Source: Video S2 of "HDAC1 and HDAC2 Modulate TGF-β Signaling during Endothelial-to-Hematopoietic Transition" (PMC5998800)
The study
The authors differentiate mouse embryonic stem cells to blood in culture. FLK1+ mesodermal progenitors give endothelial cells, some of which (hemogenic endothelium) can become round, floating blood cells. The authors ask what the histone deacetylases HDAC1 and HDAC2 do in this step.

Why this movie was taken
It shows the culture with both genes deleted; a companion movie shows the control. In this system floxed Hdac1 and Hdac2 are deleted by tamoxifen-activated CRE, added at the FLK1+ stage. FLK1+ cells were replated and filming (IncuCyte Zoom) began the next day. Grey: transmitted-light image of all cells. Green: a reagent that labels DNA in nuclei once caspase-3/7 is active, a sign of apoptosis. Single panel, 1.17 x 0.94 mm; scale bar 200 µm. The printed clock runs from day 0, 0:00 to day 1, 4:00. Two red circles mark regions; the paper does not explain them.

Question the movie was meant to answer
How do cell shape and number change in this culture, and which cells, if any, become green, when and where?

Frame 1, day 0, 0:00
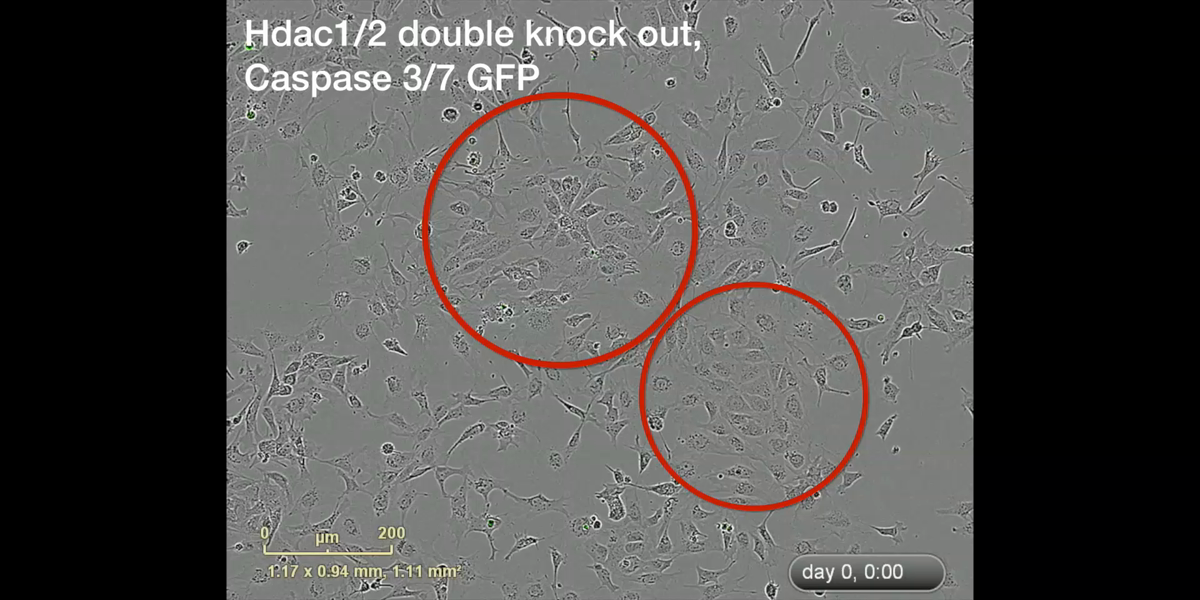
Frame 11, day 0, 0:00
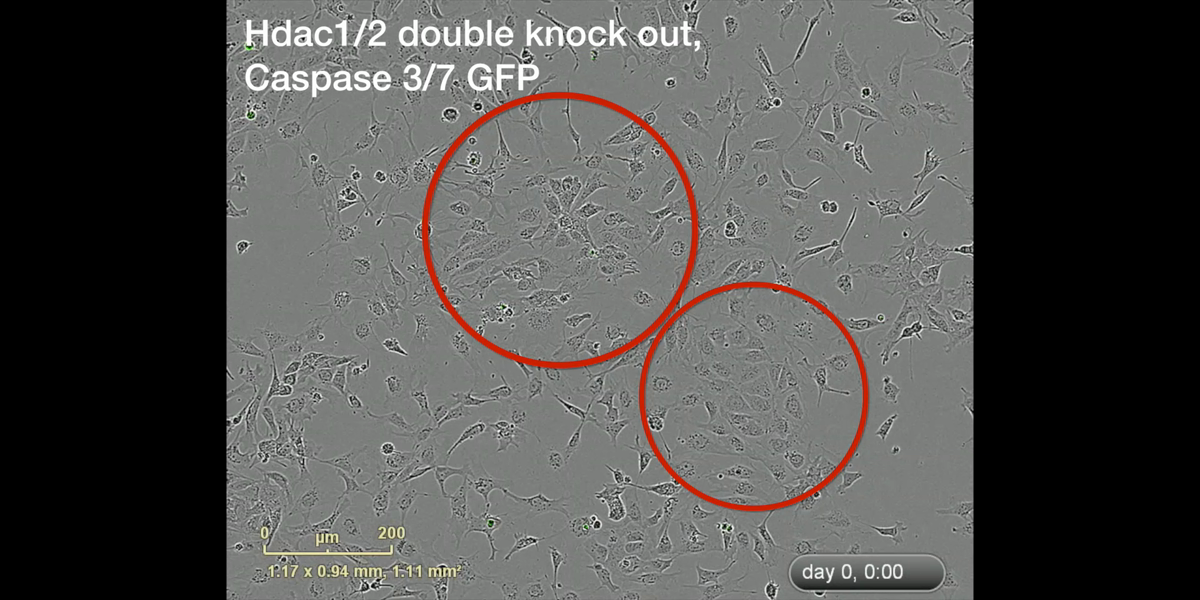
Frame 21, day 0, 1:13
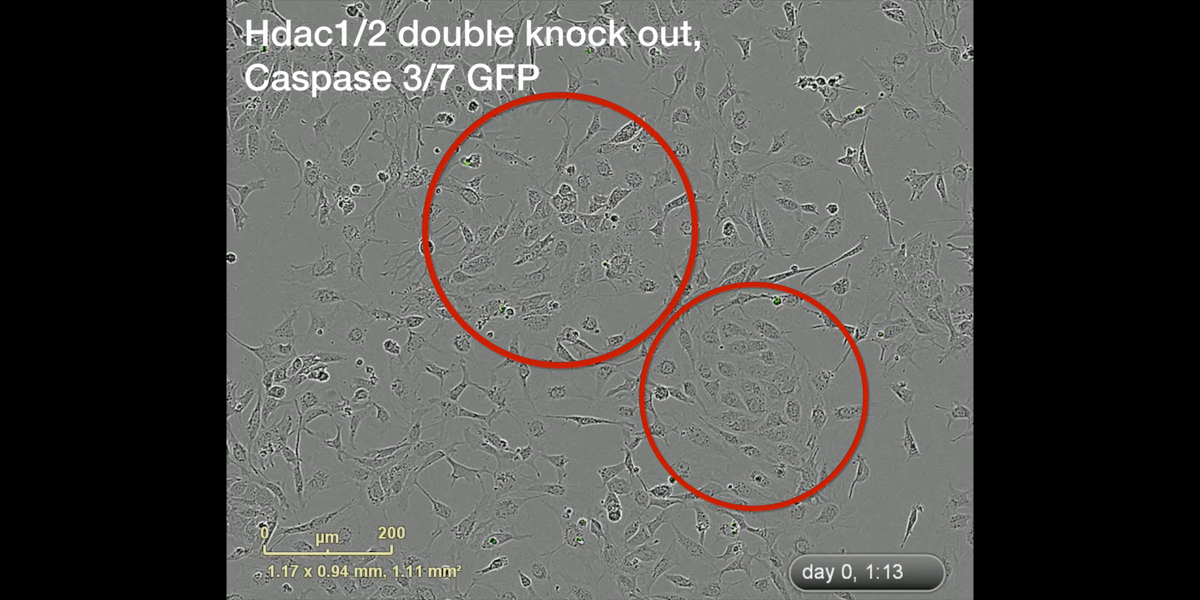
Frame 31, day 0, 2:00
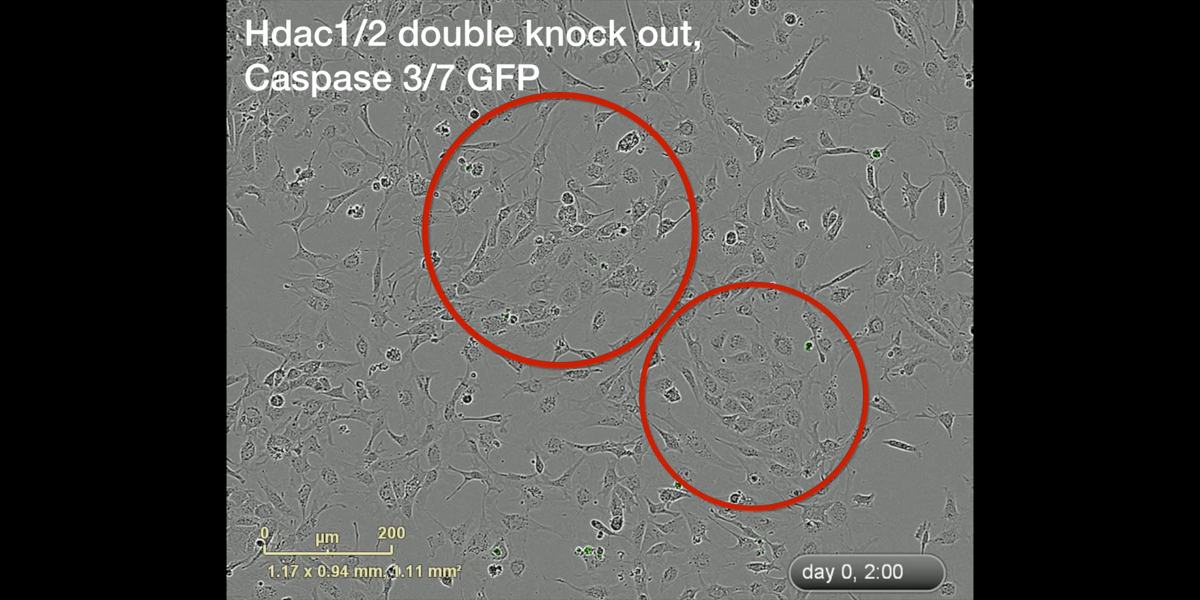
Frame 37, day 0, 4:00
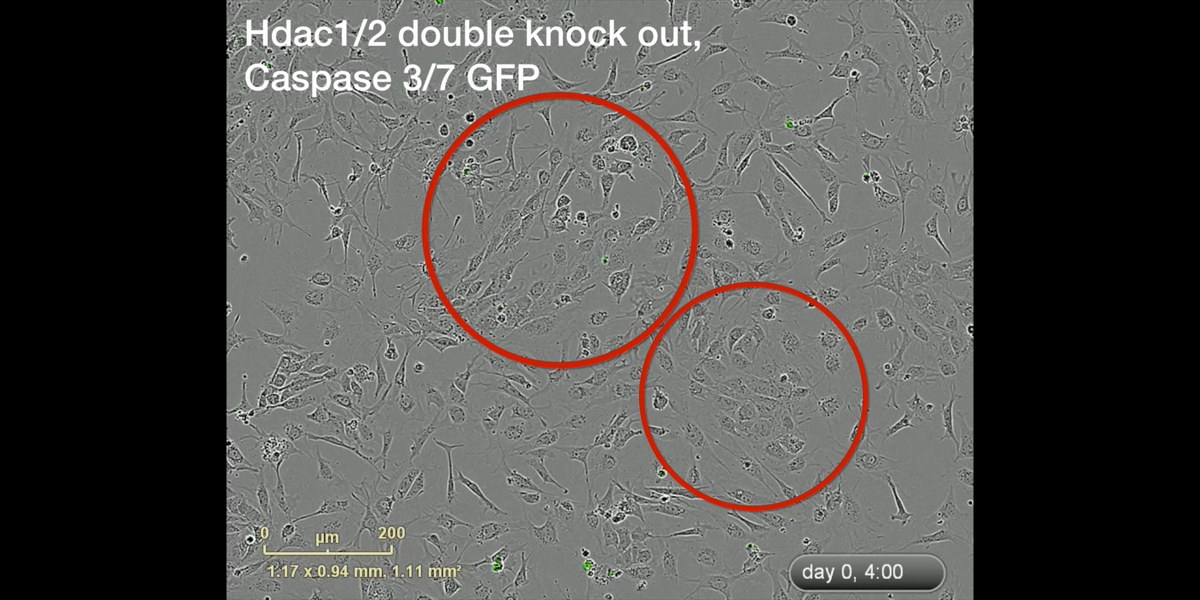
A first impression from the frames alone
One site makes rounded clusters repeatedly for 28 hours, then becomes a death focus. Seen: cells converge at 0:00 into a rosette. At or near the same place the frames then show a knot (1:13), a round pair or lobed mass (2:00-6:00), a granular group (8:00), a grape-like group (10:00), a lobed mass (12:00), separate round cells (14:00), and clumps from 16:00 on that gain caspase-3/7 signal. By eye the site stays within several tens of micrometres although neighbouring cells move freely. Earlier notes treated these clusters as separate episodes. Inference: this could be a fixed clonal or adhesive niche, such as a hemogenic endothelial colony, whose cells repeatedly start rounding and fail, first reversibly and later by dying. A local matrix or crowding focus that traps passing cells is the main alternative. The circle may have been drawn because of this activity, so selection is a concern.

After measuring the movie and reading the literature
A cell clump lies near a later death focus
In one film of a mouse blood-forming culture lacking HDAC1 and HDAC2, one patch holds a group of cells at eight consecutive time points and dying cells gather near it a day later, but pictures two hours apart cannot show that the patch makes clusters repeatedly, and persistent patches are ordinary in the companion films.

The decisive tests cannot be run on this file: pictures are two hours apart, drift could not be removed, and no marker shows cell identity or clonality. Everything below concerns one site in one film.

The cultured cells include endothelial cells that should become round blood cells; without HDAC1 and HDAC2 they die. The reader noticed that the centre of the upper circle seems to form rounded clusters again and again and ends as a death focus.

Part of this is seen. A group of cells lies within about 40 um in 8 of 8 pictures from 1.2 to 14 h. It is compact in about six, flatter at 8 h and two round cells at 14 h. High-contrast density there is at or above the 91st percentile at 17 of 17 times, though I chose the point after looking, and points 15-20 px away drop to the 60th-79th percentile at 10 h. At 24-28 h green there is at the 91st-99th percentile.

'Repeatedly' is not shown: the group is never absent, but its changes of shape and size leave exchange of cells, or rounding and re-spreading, open. 'The same site' holds only loosely. The strongest density peak at 10-14 h is a neighbouring debris mass, it lies about 50 um below the early knot after 22 h, and its movement is within the null range. The strongest green nearby is about 70 um away.

Persistence is common. Three of the six top places in this film stay dense throughout, and the top place in 3 of 4 other films, two of them controls, ranks higher. Early density hardly predicts death: 4 of 12 early clusters end strongly green, and rho is 0.18 over 96 patches, 0.10 without this site. The lower circle becomes a focus from a low-contrast sheet.

One granular, green-flecked mass seems to approach the knot and lies beside it when it breaks up at 16 h. The control has two granular adherent cells that appear to hold green beside round-cell clusters. Debris uptake is therefore possible but untested.

The source prints this site at its first and last time points in Figure 3E and reads it as failing blood formation; Figure S5 shows caspase rising in 3 of 3 knockout wells. Runx1-null hemogenic cells are already known to stay in tight clusters, with those that leave dying. The best account is an ordinary persistent cell-dense area, made conspicuous by selection, while death rises everywhere. Filming every 5-10 minutes with clonal labels and endothelial and phagocytosis markers would decide.

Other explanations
Rivals overlap, so the figures need not sum to one.
1) Hemogenic endothelial colony whose cells try to round up and die (about 25%). For: the authors' day-2 arrow points in this region and arrows are defined as hematopoietic progenitors; Runx1-null cells stay in tight clusters and those leaving die. Against: no marker in the film; the main green peak is ~70 um from the early knot.
2) Repeated rounding and re-spreading at one niche (about 10%). For: compact at 6 h, flatter at 8 h, compact and larger at 10-12 h, two round cells at 14 h. Against: cells are present in 8 of 8 pictures, so separate episodes are not shown; 2 h spacing cannot decide.
3) Adhesive or crowding trap for passing cells (about 20%). For: apparent approach of one granular mass. Against: no tracked cell, and no visible matrix feature.
4) Selection of a striking patch (about 85% as a contributor). For: circled and printed by the authors; an uncircled place is nearly as persistent, and 3 of 4 other films have a higher-ranked one.
5) Duplicated frames or drift as the only cause: excluded for duplicates (17 different pictures); drift remains an unmeasured error of position.

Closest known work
PMC5998800 (opened; source): the same site at start and end, read as failed transition with apoptosis; gives no history of the site.
PMC4993433 (opened; nearest other paper): without RUNX1, hemogenic endothelial cells stay adherent in tight clusters and the few that separate die rapidly by apoptosis; GFI1/GFI1B recruit CoREST, which includes HDAC1 and HDAC2. Same: adherent clusters and death. Differs: another gene, no site history.
PMC5477512 (opened): budding of blood cells is more frequent at the centre of large patterned human colonies. Normal cells, no death focus.
PMC5868988 (opened): RUNX1 dosage, rare patches of round cells; loosely related.
PMC7612538 (not opened; abstract only): live tracking of dead-cell clearance in fly embryos; a lead only.
LEFT AS NEW: only the intermediate history of one site (a cell group in 8 of 8 pictures, then a nearby focus) and the possible arrival of debris.

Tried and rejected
Drift registration by phase correlation and block matching: failed in this film. Early clusters as general predictors of later death: 4 of 12, rho 0.18, p 0.08; an earlier rho of 0.28 came from overlapping sites, as did 0.51 for 12-16 h, which has no non-overlapping version. Fixed centre: within the null, and the peak sits on debris at 10-14 h. Site uniquely persistent: rejected across films. Site coordinates were chosen after viewing, so ranks are descriptive only. Many random discs hold no green, which inflates green percentiles. The contrast measure cannot separate rounded live cells from debris. Hourly knockout film mmc6: one persistent site viewed closely held changing loose cells, not a comparable knot or death focus, and has no caspase label.

